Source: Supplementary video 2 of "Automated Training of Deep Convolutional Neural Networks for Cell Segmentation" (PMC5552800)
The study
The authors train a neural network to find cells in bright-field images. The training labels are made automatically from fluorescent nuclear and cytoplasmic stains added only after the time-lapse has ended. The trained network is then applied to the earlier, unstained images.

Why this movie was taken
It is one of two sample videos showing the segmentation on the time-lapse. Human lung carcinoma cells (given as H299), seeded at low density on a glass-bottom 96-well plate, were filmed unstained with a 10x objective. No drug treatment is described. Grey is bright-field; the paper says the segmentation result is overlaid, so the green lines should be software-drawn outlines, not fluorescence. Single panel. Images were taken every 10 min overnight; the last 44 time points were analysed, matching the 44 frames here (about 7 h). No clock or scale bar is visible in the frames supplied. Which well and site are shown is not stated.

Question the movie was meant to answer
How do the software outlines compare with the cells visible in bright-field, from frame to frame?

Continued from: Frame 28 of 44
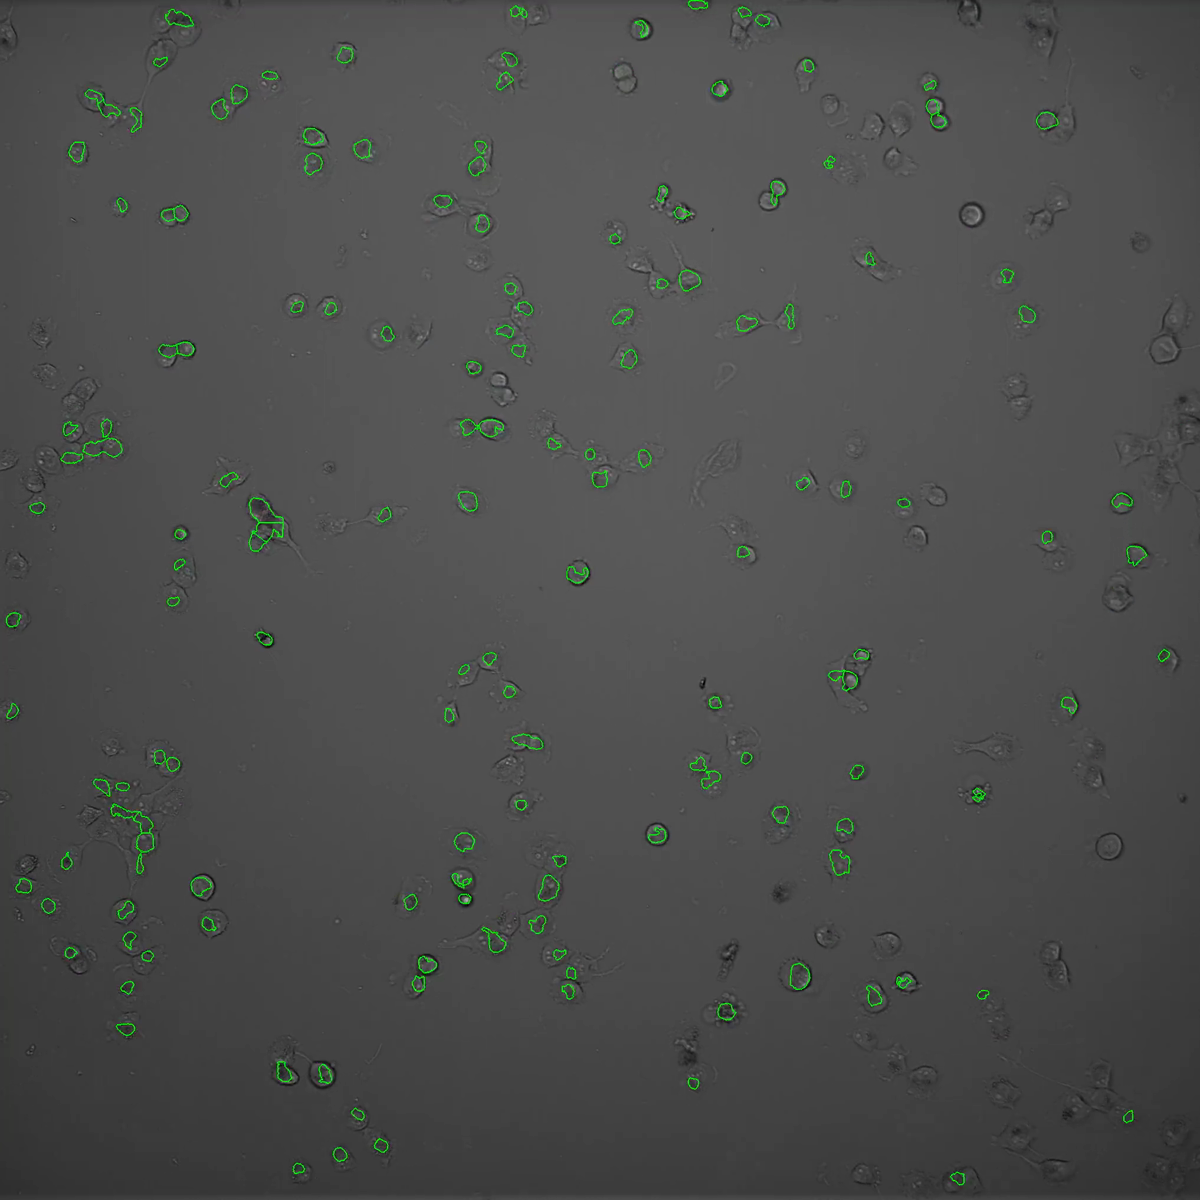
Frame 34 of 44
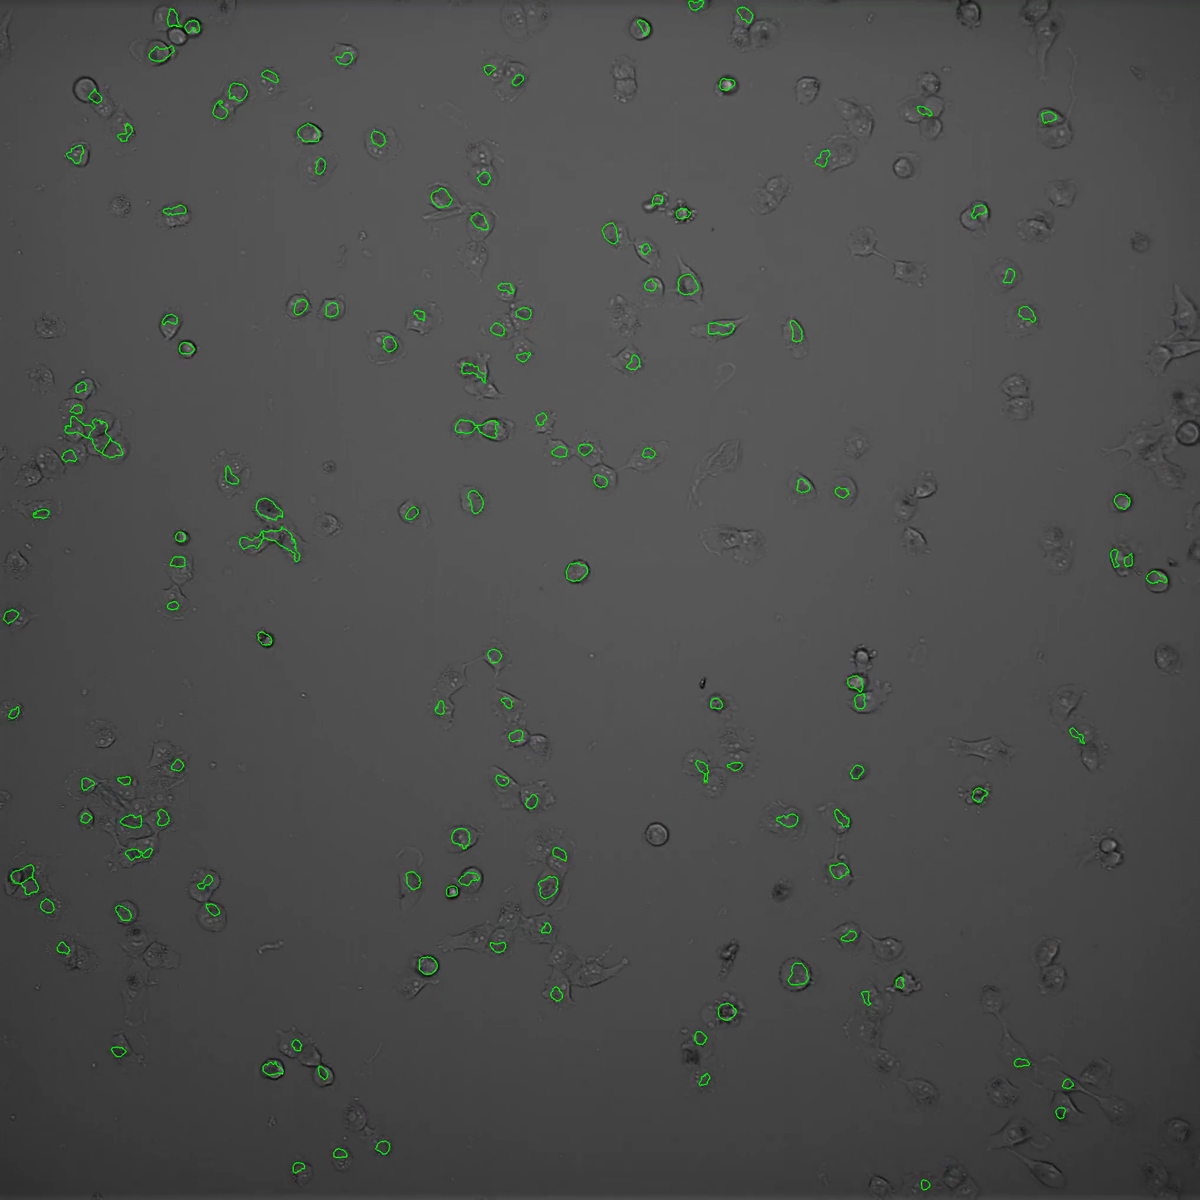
Rounding resolves into division for several cells that had been waiting without a furrow. The lower-left and upper-right spheres split in the same interval, by frame 29, about 20 and 30 min after rounding; the lower-left daughters then lose their dark rims and flatten side by side, while the upper-right pair stays rounder. The compact cell at the right edge is also two bodies by frame 29. The bottom-left teardrop divides at frame 31, about 60 min after drawing in its fringe, and a smooth sphere at lower right stretches at frame 32 and is two bodies a frame later, its daughters fringed by thin processes. Their rounding therefore looks mitotic; the unequal waits fit spindle checkpoints satisfied at different times. The central sphere and the one below and right of it stay single, so prolonged mitosis or poor attachment remains possible.

Older daughters rebuild adhesions: the pair beside the knobbly cells spreads into flatter, granular bodies. Meanwhile new spheres appear near the upper-left and right edges, and another upper-left cell rounds and splits by frame 34. A cell in the right-centre cluster becomes knobbly, either reversible blebbing or early death.

Segmentation closely outlines the central sphere but misses the new upper-left sphere and both lower-right daughters.

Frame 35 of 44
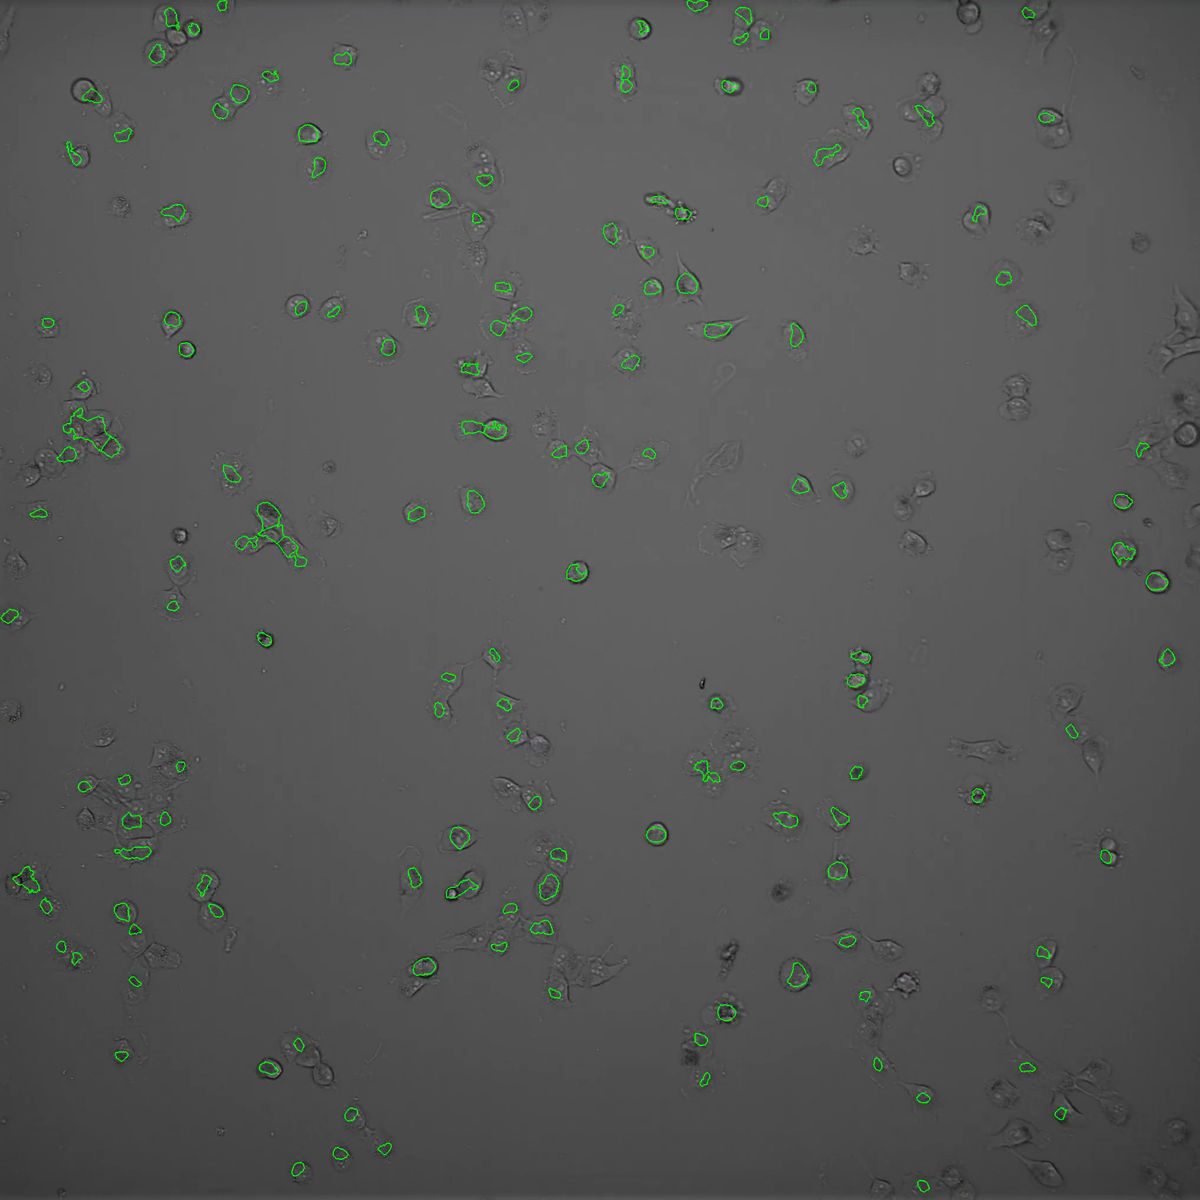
No new cytokinesis furrow is clear in this interval, but an old one may be finishing. At upper right of centre, the thin strand between two flat cells disappears, and both bodies are now separate. These are the daughters of the dumbbell that furrowed at 210 min, so the strand is probably their leftover intercellular bridge, parting about 130 min later as the spread sisters pull apart. In other animal cells the ESCRT-III machinery cuts this bridge (PMC9730121); here, simple breakage or a withdrawn tail could look the same. At right, the lowest cell of a three-cell chain grows a sharper downward point, as polarised spreading or a drawn-out tail would produce.

The central sphere, the one below and right of it, and the newer upper-left and right-edge spheres all stay single. Another 10 min without a furrow fits a wait before anaphase but does not prove mitosis. The knobbly cell in the right-centre cluster changes the shape of its knobs, suggesting active blebbing without settling whether it is dying.

Segmentation recovers the lower of those two central spheres and one of the lower-right daughters, but drops a still-intact ruffled cell near the bottom right.

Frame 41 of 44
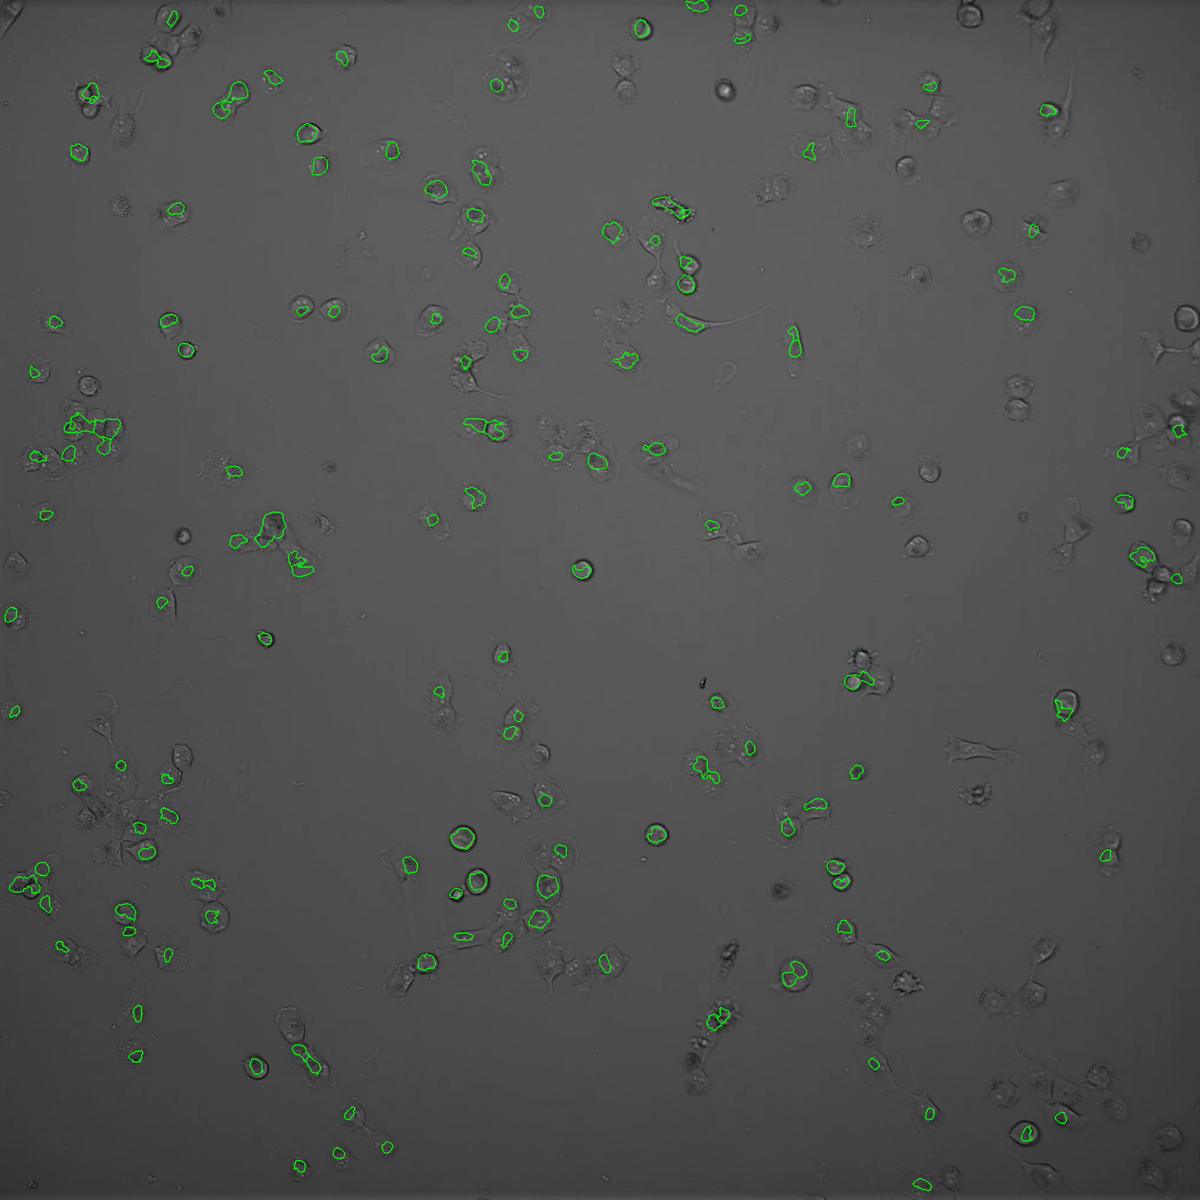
Rounding and division can be followed from start to finish in one cell of the lower-right area. It is flat until frame 37, a dark-rimmed sphere by frame 38, and two small touching bodies in the last interval, so sphere to split took about 30 min. That fits a spindle checkpoint wait followed by fast anaphase and ring contraction. The triangular cell at upper centre follows the same course, drawing in its points, becoming a sphere and then dividing. The waiting right-edge and upper-left spheres also divide, by frames 37 and 39, and a second upper-left sphere by frame 40; the first upper-left one had been round for at least 50 min. The sphere at the lower right edge of the upper half also probably splits.

Other cells round without a furrow, including one farther right of the lower pair and two left of lower centre. The central sphere and the one below it still have not divided, which makes ordinary mitosis less likely.

Near the dividing upper-centre cell, a bipolar cell shifts toward one tip and leaves a long tail, as if its rear adhesions release late.

Segmentation outlines the lower pair separately, but also cuts a large, still-single cell nearby into two.

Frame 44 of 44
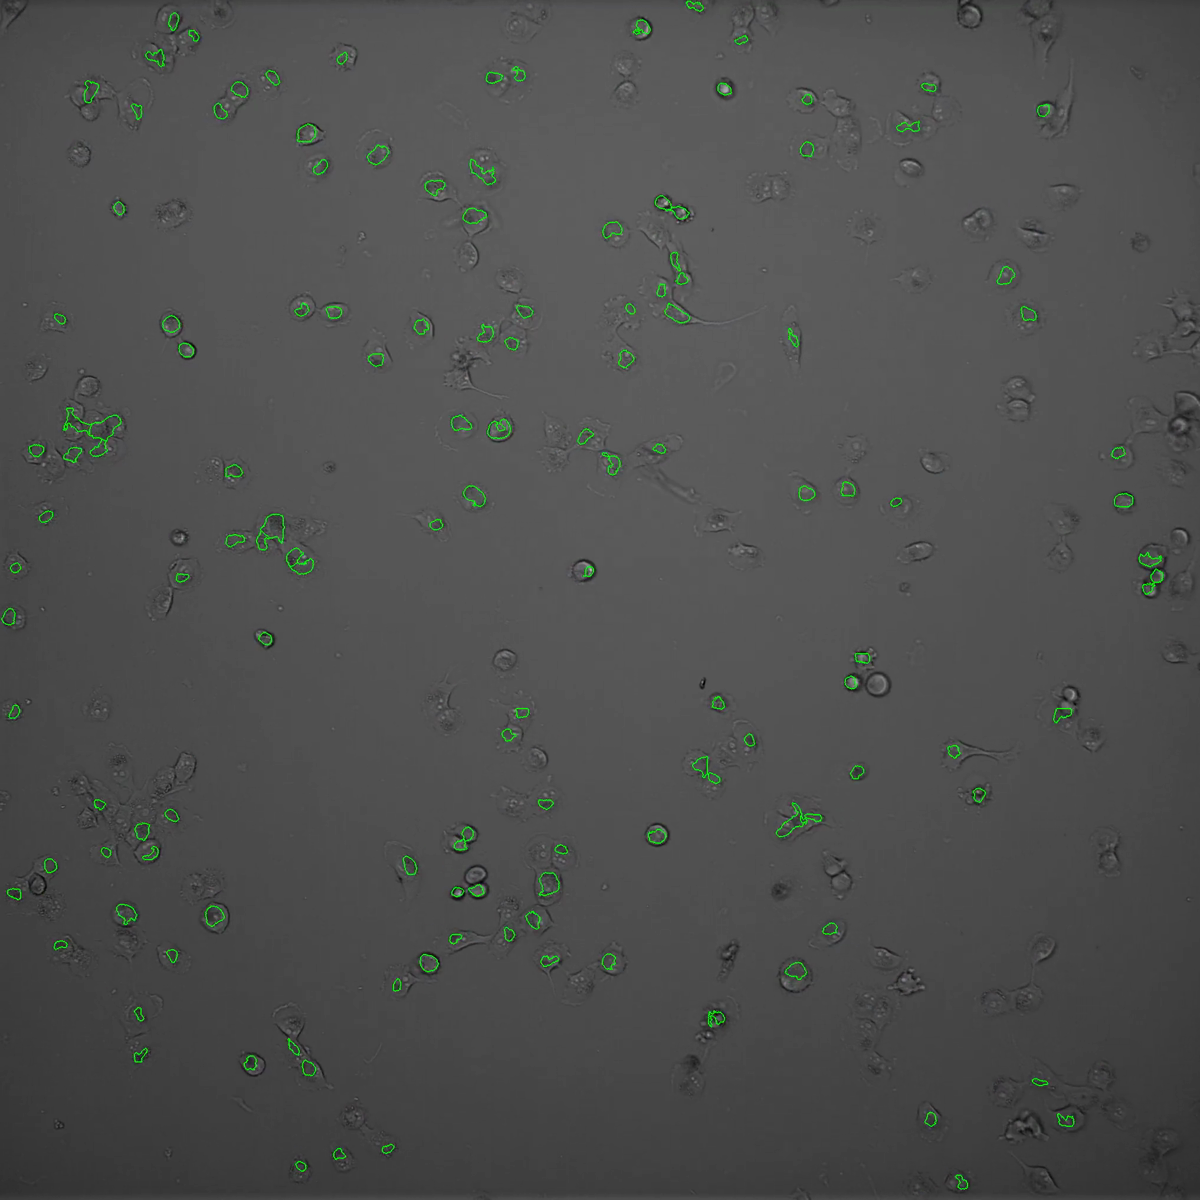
Two spheres that had been waiting left of lower centre divide one after the other. The upper is two touching bodies by frame 42, while its neighbour stays single until the last interval. A right-edge sphere also becomes two bodies by frame 42. Their rounding was therefore mitotic entry, and the staggered splits fit each cell's spindle checkpoint releasing anaphase independently. At lower right, another sphere becomes two bodies by frame 43, then a dark, knobbly mass 10 min later, probably daughters blebbing as cortical tension relaxes, although early death could look similar.

A flat cell beside two small bodies, right of centre, rounds over 20 min, a new candidate for mitosis. The upper-centre daughters instead elongate, and the upper daughter of the earlier lower-right pair turns angular, as renewed adhesion would produce. The central sphere and the one below it end the movie undivided, so arrest or poor attachment remains possible.

Segmentation drops two intact spheres at frame 42 and regains both at 43, heals its false cut through the large single cell, but finally loses the respreading lower-right pair.

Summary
These lung carcinoma cells cycle between gripping the glass and letting go to divide. Integrin adhesions and actin-driven lamellae are known to keep such cells spread. At mitosis, adhesions loosen, cortical myosin rounds the cell, and an actomyosin ring pinches it in two. The movie shows the shapes, not these molecules. The cells divide asynchronously: one below the left-hand cluster by 10 min, one right of centre by 40 min, a notched cell at 70–90 min, several pairs at 110–140 min, three splits within the interval ending at 210 min, three more in the one ending at 280 min, and further divisions up to 430 min. The round phase varies widely. From rounding to split, cells took about 20 min (two cells), 30 min (two), 50 min (above centre), 70 min (upper centre) and 100 min (right of centre, above the middle), and one near the upper-left edge stayed round for about 150 min before splitting. The visible split usually fitted within 10 min, as expected for a variable checkpoint wait followed by fast anaphase. One cell showed a probable metaphase plate for 30–40 min and then split across it. Daughters turned angular, sometimes blebbed, and respread over the next tens of minutes; one pair stayed joined by a thin strand until about 130 min after furrowing. A few dark, knobbly bodies persisted and were probably dying or dead.

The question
The movie answers this partly. Outlines find isolated round cells best, but not steadily. The central sphere is outlined in every frame, yet the outline shrinks to about half its usual area in some (frames 7–8) and less at the end. The equally unchanged sphere below and right of it has essentially no outline in 7 of 44 frames (9, 10, 18, 29, 31, 34 and 42). In spread cells the outlines mark a probable nuclear region rather than the cell border. The number of separate outlined patches swings between about 85 and 150, for example from about 102 to 152 between frames 39 and 40, far faster than cells can divide or die. In the paper's companion movie the same count stays at about 205–235 and changes by roughly 6% or less per interval, so such swings are not inherent to the method. Errors also track cell state: dividing cells are missed (dumbbell daughters in frame 15, two furrowing cells in 22), single cells are falsely cut (right edge in 21, lower right in 40–41), clusters merge (15 and 22), and many flat cells at lower right stay unoutlined. Without stained nuclei or hand-drawn outlines, accuracy itself cannot be measured.

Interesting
First, the central sphere and the one below and right of it stay round and undivided for all 430 min. Because another cell divided after about 150 min as a sphere, a long round phase does not by itself exclude mitosis. Poor attachment still seems likelier than arrest, but with only moderate confidence. A DNA dye and phospho-histone H3 staining would separate these.

Second, the duration of blebbing may predict fate better than its presence. A sphere near the top centre broke out in blebs at frame 18 and kept them for 260 min, whereas a cell at the top edge blebbed violently for 10–20 min around frame 10 and became two smooth bodies by frame 14. I am fairly sure the first was dying and the second dividing. A live caspase-3/7 reporter with annexin V would test this, and myosin inhibition would test the bleb mechanism.

Third, some sisters regrip unequally, with one turning angular first (frames 23, 24 and 44). This could reflect inherited adhesion sites or retraction fibres, or merely chance; confidence is low. Tracking many sister pairs with labelled paxillin and actin, on uniform and patterned substrates, would tell.

